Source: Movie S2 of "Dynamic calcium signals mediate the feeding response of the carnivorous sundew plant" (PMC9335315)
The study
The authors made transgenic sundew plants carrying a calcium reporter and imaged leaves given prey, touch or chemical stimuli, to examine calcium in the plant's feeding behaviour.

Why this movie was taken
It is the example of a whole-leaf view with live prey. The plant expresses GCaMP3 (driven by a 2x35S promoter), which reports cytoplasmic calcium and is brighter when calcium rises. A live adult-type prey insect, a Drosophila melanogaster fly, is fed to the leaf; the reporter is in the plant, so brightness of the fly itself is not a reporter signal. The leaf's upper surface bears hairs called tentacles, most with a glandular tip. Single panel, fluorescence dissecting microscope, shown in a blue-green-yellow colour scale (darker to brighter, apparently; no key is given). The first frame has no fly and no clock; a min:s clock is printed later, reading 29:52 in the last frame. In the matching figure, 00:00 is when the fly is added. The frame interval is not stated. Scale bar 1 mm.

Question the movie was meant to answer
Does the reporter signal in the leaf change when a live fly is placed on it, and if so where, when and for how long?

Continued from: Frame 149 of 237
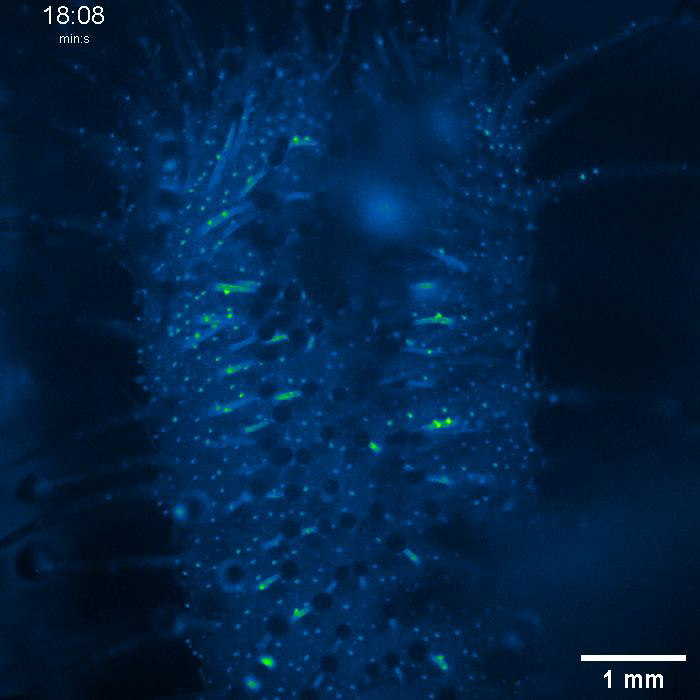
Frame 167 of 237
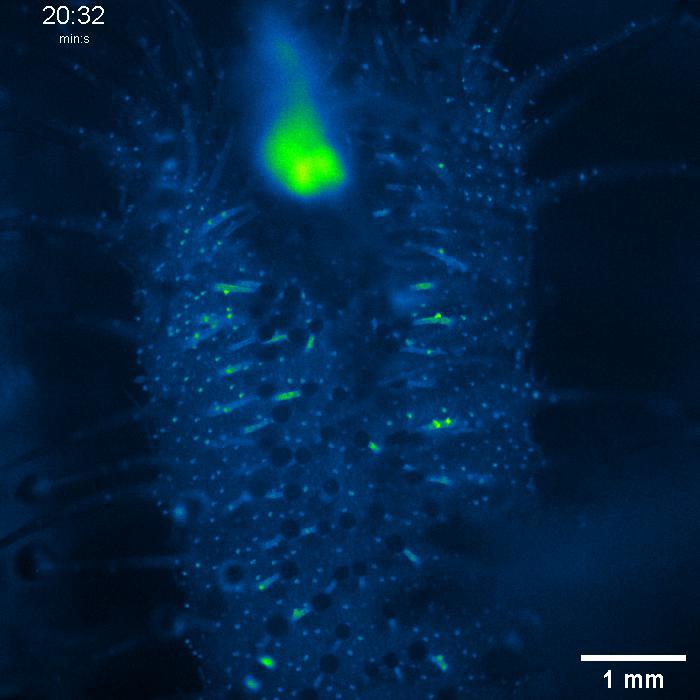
The trap keeps drawing its marginal tentacle inward at a slowing pace, while calcium signal remains in scattered stalks. The head advances about 0.2 mm in 144 s. By 18:32 it has cleared the short stalk it overlay, which still shows strong GCaMP3 signal, so that brightness was not just overlapping light. From about 18:56 to 19:44 a thin strand, perhaps a fly leg or drawn-out mucilage, extends from the fly to near this head. If they are joined, the fly could be pulling the head, so active bending remains likely but less secure.

On the opposite flank, the midline stalk that dimmed at 18:08 is back at its former level by 18:16, together with the blade around it. The loss lasted one frame and was probably shade rather than calcium recovery.

The fly is nearly still from 19:20 to 19:44, then shifts toward the opposite flank, uncovering tip-side stalks with only modest signal. Other uncovered hotspots remain visible but keep weakening slowly, and no new wave appears.

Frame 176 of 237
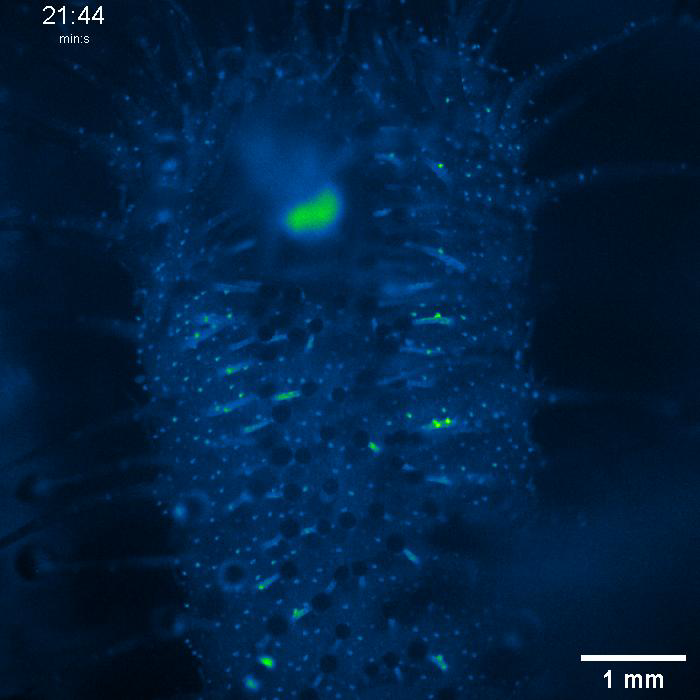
The trap's inward-drawn tentacle has probably stalled. Its blurred head holds nearly the same place until 21:20, then by 21:44 seems displaced slightly toward the leaf tip and smeared over a neighbouring stalk. Faint strands extend from the fly toward the base, and a faint band near the head at 21:44 could be legs, a wing or mucilage. If joined to the head, they would make this latest movement a pull by the fly rather than active bending.

Much of the calcium loss near the fly is doubtful. Tip-side stalks dim at 21:04 as the fly swings over, regain GCaMP3 signal by 21:20 as it withdraws, then dim again, which fits shade. Two stalks on opposite flanks are bright through 21:20 but fade by 21:44; the blade around one darkens with it and the displaced head lies by the other, so neither is good evidence that calcium fell.

Farther toward the base most stalks and presumed sessile glands can still be picked out but continue their slow decline, by about a seventh in bright area. No new wave appears, and the fly still struggles.

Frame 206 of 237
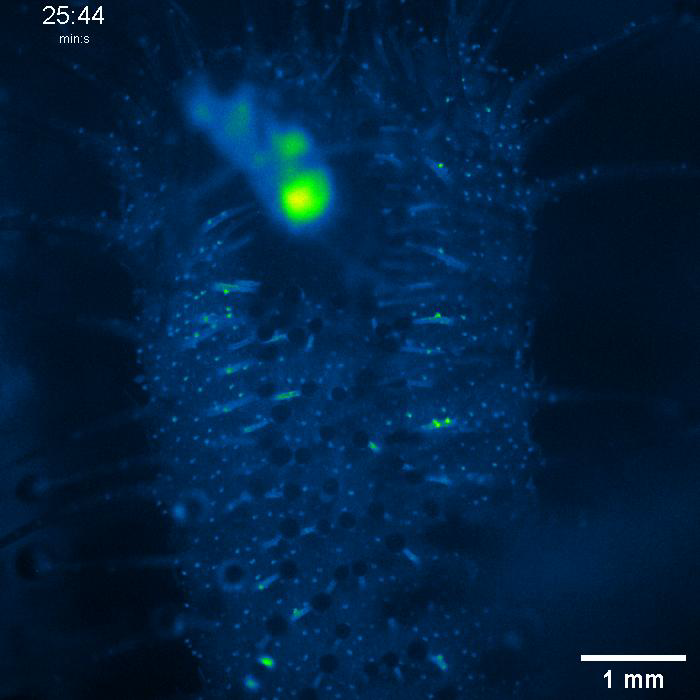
The trap now seems to be holding its prey more firmly while most of its calcium response fades. The fly still twists at 22:24, but from 23:44 to 25:44 it mostly pivots about one end, as mucilage restraint and perhaps tiring would produce. Its brighter glow is probably just its new posture.

Stalks on the flank just behind the fly brighten in GCaMP3 between about 23:04 and 25:44, but only back toward the level they had at 20:32, before the fly shaded them. They are being uncovered rather than newly activated. Nearby newly exposed stalks show only modest signal. Toward the base about half of the hotspots drop out and bright area falls by a third, the clearest loss for several minutes. Either calcium entry is ending in these cells despite the struggling prey, or bleaching is catching up with them. No new wave appears.

The marginal tentacle's probable head stays near the same place until 25:04, then appears roughly 0.3 mm closer to the fly at 25:44, and two stalks beneath it dim and flicker as it shifts. A strand running between head and fly at 23:44–24:24 makes pulling as plausible as renewed bending. Other marginal tentacles remain outspread.

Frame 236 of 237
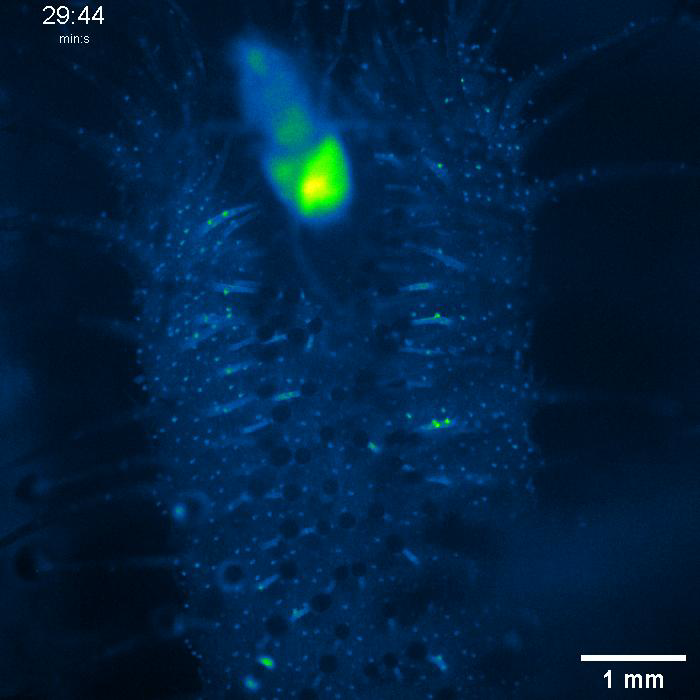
The trap now holds a nearly anchored fly, and almost 30 min after feeding its calcium response has largely subsided. The fly mostly pivots about one end but still shifts at 29:04 and 29:44, so it is restrained rather than immobile.

On the flank it turns away from, a stalk dim at 25:44 gains bright points by 28:24, dims at 29:04 and is strongest at 29:44. It does not exceed its level before the fly shaded it, so changing shade is enough and fresh calcium entry need not be invoked. On the opposite flank, one stalk brightens in GCaMP3 by 26:24 and stays bright, probably as the blurred tentacle head cleared it.

Stalks and sessile glands farther behind the fly go on dimming, and bright area toward the base is now below its level just before feeding. Falling back past the starting level suggests that bleaching adds to genuine calcium recovery. The few strong hotspots that hold were already bright in the unfed leaf.

A persistent strand runs from the fly toward the base, probably a leg or mucilage. The marginal tentacle's head is no longer clear, so further bending is unproven. No new wave appears, and other marginal tentacles stay outspread.

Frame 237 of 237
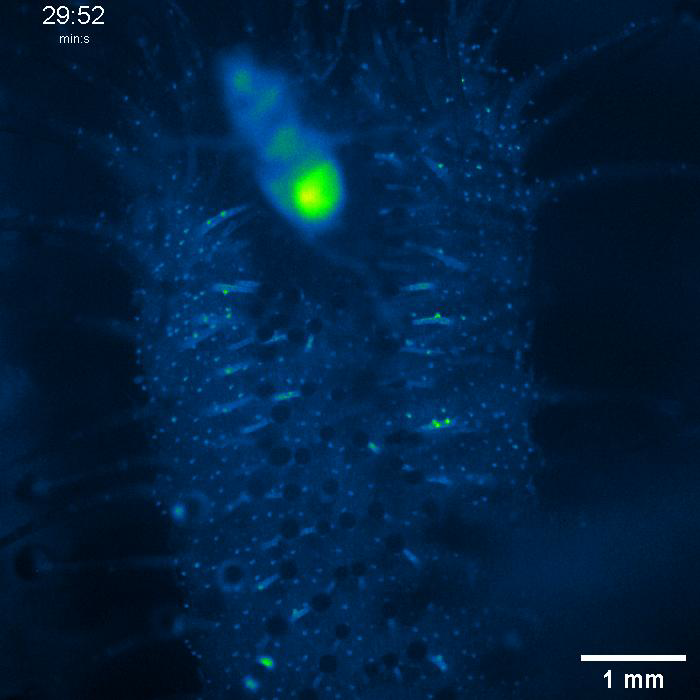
The leaf's calcium pattern holds steady over these last 8 s, although the fly can still move. The fly shifts slightly toward one flank, and the strand trailing from it sweeps toward the other. That free swing suggests a leg or loose mucilage more than a taut tether. The stalk nearest the fly dims slightly as the body approaches, so shade is enough to explain it, while GCaMP3 signal elsewhere barely changes.

The movie ends with the response over in most places. Local rises became convincing about a minute after feeding in separate tentacle stalks; calcium then left the stalk bases as slow rings and spread outward through the blade over several minutes, recruiting further stalks and presumed sessile glands. Most have since faded, and the hotspots still bright were bright before the fly came. Repeated tugging probably started the stalks and a cell-to-cell relay probably spread the signal, though prey chemicals cannot be excluded. One marginal tentacle bent, about a minute and a half after calcium rose in its stalk. That order suits a link between calcium and bending but, seen once and with the fly touching it, does not prove it.

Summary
The sundew leaf is a sticky trap that senses prey through its tentacles. At rest (frames 1–10), GCaMP3 signal is low in most of the blade and drifting down, but some stalks and spots are already bright. It is higher everywhere as the fly lands, then partly subsides. From about 0:56, calcium rises in separate stalks beside the fly and near the midline 1–2 mm toward the base. From 1:12, rings of calcium leave stalk bases and expand at about 3 µm per second; they merge and move toward the margins, where the outermost glands peak near 7 min. The response is greatest at about 5 min toward the base and 8 min at mid-blade, then declines. At 7:28 one marginal tentacle's stalk lights up; it starts bending at about 8:56, lies over the blade by 16:32 and nearly stops by 21 min. By 29:52 most responding cells are dim while the fly, apparently restrained, still shifts. Probably each pull on a sticky head admits calcium into its stalk, neighbouring cells relay it, and pumps clear it.

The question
Mostly answered. GCaMP3 signal rises after the live fly arrives, first in short tentacle stalks, then in presumed sessile glands and, faintly, the blade, as slow local waves rather than one fast sweep. Compare frames 10, 26 (1:44), 35 (2:56) and 50 (4:56). Individual rises last from under a minute to many minutes; the overall response has halved by about 12 min and is near or below its starting level at the end. The strongest hotspots still bright then were also bright before feeding. Onset is uncertain because the fly hides contacted cells. Without an unfed control, bleaching may contribute to the decline, and touch cannot be separated from prey chemicals.

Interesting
First, calcium spreads from stalk bases at about 3 µm per second and recruits glands and stalks in order of distance from the midline. Confidence is high in the spread and low in its mechanism. In sundews, action potentials are reported to stop at the tentacle base [PMC10181276], so a slower chemical relay may take over. Stimulating one tentacle on a clamped blade, with and without calcium-channel blockers, would test this.

Second, the only tentacle seen to bend had a calcium rise in its stalk about 90 s earlier, and that signal was declining as it bent. Confidence in the order is good, in causation low: there is one case and a fly leg touched it. Imaging many single marginal tentacles while deflecting their heads, with calcium entry blocked in some, would test it.

Third, calcium falls in many stalks while the fly still struggles, perhaps because tentacles desensitise or the restrained fly pulls fewer heads. Confidence is low, because bleaching fits too. Repeating identical mechanical pulls for 30 min, alongside an unfed leaf under equal illumination, would distinguish these.

